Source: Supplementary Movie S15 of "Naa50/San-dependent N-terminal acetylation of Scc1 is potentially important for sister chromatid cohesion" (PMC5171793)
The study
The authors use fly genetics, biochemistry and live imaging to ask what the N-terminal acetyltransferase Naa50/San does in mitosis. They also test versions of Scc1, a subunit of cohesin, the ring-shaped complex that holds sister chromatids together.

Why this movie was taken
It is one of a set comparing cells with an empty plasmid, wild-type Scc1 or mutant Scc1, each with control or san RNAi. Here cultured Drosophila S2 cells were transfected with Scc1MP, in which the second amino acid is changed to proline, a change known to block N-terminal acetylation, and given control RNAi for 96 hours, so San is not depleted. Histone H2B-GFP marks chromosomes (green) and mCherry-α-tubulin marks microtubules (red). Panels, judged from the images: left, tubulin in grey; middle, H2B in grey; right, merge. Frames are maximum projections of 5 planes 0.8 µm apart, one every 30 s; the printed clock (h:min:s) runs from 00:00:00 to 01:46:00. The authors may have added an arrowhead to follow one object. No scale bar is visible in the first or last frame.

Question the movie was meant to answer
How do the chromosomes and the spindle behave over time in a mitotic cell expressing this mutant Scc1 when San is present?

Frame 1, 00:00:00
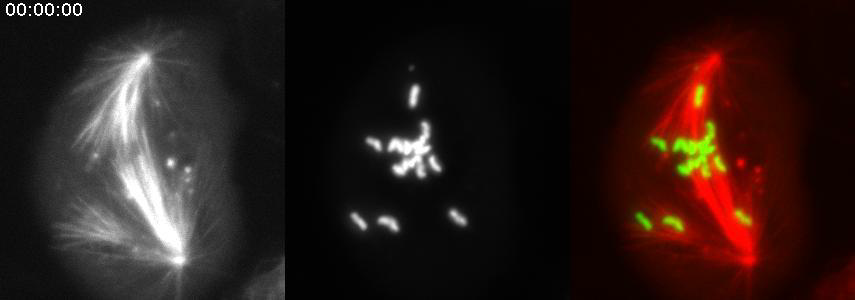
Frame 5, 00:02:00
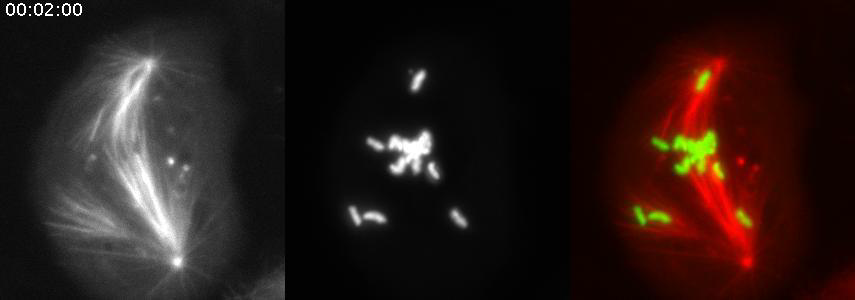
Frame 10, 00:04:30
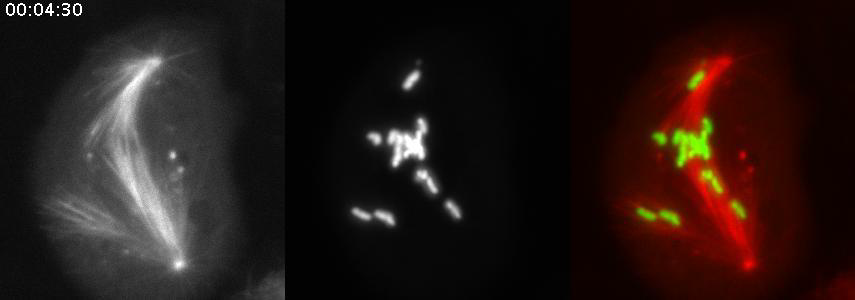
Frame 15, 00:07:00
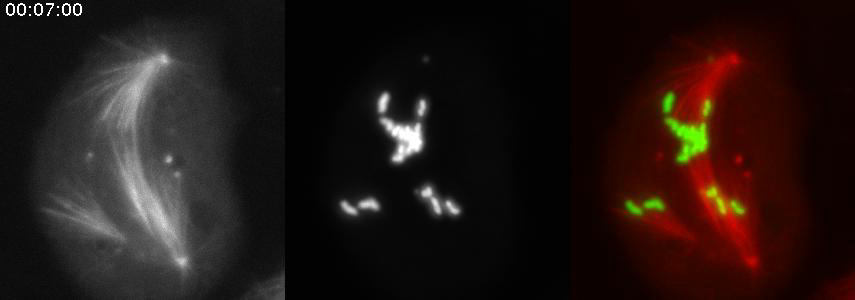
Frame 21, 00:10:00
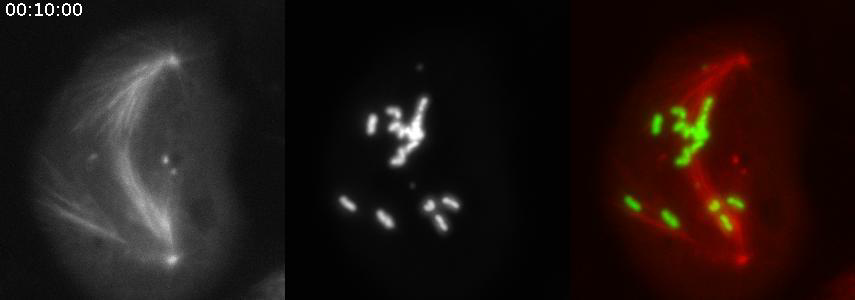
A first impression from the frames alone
With San present, single chromosomes leave, reverse and rejoin on a bipolar spindle that never segregates them. Seen: rods leave the cluster one at a time (e.g. frames 7-10, 11-13, 25-30), stall, reverse and sometimes rejoin it, while the pole-to-pole distance hardly changes. Known: control RNAi should leave the cell's own Scc1, and cohesion normally balances poleward pull. Inference: the rods are probably single chromatids that lost cohesion early. The Scc1MP protein would then have to act dominantly, for example by occupying Smc1/3 or loading sites without supporting stable cohesion. Scattering precedes the recording, so uncoordinated cohesion loss during an unseen arrest, or mono-attached pairs, could give the same picture.

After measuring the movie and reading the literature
Mutant cohesin subunit scatters chromatids despite normal San
In one filmed fly cell making a cohesin subunit that cannot be acetylated at its N-terminus, single chromosome rods leave the middle of the spindle and some turn back without any division being seen, which fits the dominant loss of sister cohesion that the paper itself reports and counts, with movements already known from other cohesin-loss experiments.

What decides the reading is missing from this movie: there is no centromere marker, no view of entry into mitosis and no test of how Scc1MP binds its partners. My one substitute, DNA per rod, was spoiled by saturation.

What is seen is one cell. It expresses Scc1 with proline at position two and still has San. Several rods already lie off the central cluster in the first frame, and over half an hour others leave it singly toward either pole. Of four rods followed, one reverses clearly, coming within 14 px of the upper pole and returning about 70 px, a third of the spindle; one reverses partly, by 20 px; one goes out, touches the cluster and goes out again, with uncertain identity; one only comes back. No rod was followed unambiguously from leaving to rejoining, so 'rejoin' should be read as contact in projection. The spindle stays about 200 px long. Drift and repeated frames do not explain this.

Off-plate rods appear in both cohesion-loss movies opened (S12, S16) and in none of three normal controls, which divide, one cell each.

Tubulin contrast falls to about 15% by frame 79 and rods hardly move after about frame 70. The movie alone therefore shows no segregation for roughly 35 minutes; the frozen remainder may be light damage. That cannot explain the scattering, present at frame 1.

The reader's inference of dominant cohesion loss is the paper's own conclusion, citing this movie. It counts single chromatids in 80.6% of 16 metaphase cells against 0% of 25 and 21 controls, and a mitotic index of 6.2% against 1.7% and 2.3%. Against it, the samples are small and the legend does not list this comparison among its significant ones. Total Scc1 is not visibly raised. The proposed competition for Smc1/3 or loading sites is untested.

The motion is not described in the passages read but is known: after Rad21 cleavage in fly embryos, chromatids lose attachment, reorient and move between poles, and later work names cycles of attachment and detachment driven by error correction. Cohesion fatigue after an unseen arrest is the main rival and is not excluded, since Scc1MP cells arrest.

Verdict: leaving and reversing are real; the phenotype is in the source paper and its movements resemble known behaviour of unpaired chromatids. The promised arrowhead is missing, and Fig. 7C does not resemble the first frame.

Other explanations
1. Cohesion fatigue after an unseen long arrest of another cause. For: filming starts after scattering; PMC3149067 shows uncoordinated scattering after extended metaphase arrest in human cells. Against: 80.6% (n=16) of Scc1MP metaphase cells versus 0% of controls have single chromatids; but if Scc1MP first arrests cells, fatigue would follow in the same cells and this count would not exclude it. About 13% as main cause. 
2. Mono-attached intact pairs that never congressed. For: no kinetochore marker, DNA per rod undecided. Against: the paper's own classification and the matching pictures in S12 and S16. About 7%; some outlying rods could still be pairs. 
3. Light damage. For: strong tubulin bleaching and a frozen cell after about f70, the same in S16. Against as cause of scattering: present at f1, and S12 scatters with little net bleaching (167 at f1, 130 at f85; one dim interval at f13). It may explain the motionless last hour. 
4. Projection overlap producing false 'rejoining'. Not excluded for any of the contacts seen (U, L3); it cannot explain rod T's 70 px reversal.

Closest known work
PMC5171793 (source, opened): same construct, phenotype and movie; no description of the motion. 
PMC2258333 (opened), the nearest outside paper: Drosophila Rad21 TEV cleavage gives asynchronous premature disjunction, no plate, and a mitotic delay in which 'individual chromatids often lose their attachment to spindle poles, sometimes reorient, and move between poles'. Same behaviour; differs in acute cleavage in embryos and eventual mitotic exit. 
PMC6168270 (opened): cites isolated chromatids undergoing cycles of attachment and detachment driven by error correction (Oliveira 2010; Mirkovic 2015, not opened). 
PMC3149067 (opened): scattering of single chromatids after extended metaphase arrest in human cells; supports the fatigue rival. 
PMC4769318 (listing only, not opened): Smc3/Scc1 interface opening by releasing activity. 
Left as new: only that the same kind of motion is seen in one Scc1MP cell.

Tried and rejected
Counting rods by H2B to decide chromatid versus pair: defeated by saturation and overlap. Fully automatic tracking: works for isolated rods, fails where rods touch (a check stopped on lost links; a check used hand waypoints, several of which missed). Duplicate or spliced frames and stage drift: not found. Light damage as the cause of scattering: rejected because it precedes filming and S12 scatters with little net bleaching. Matching Fig. 7C to frame 1 by rotation or flip: no match by eye.

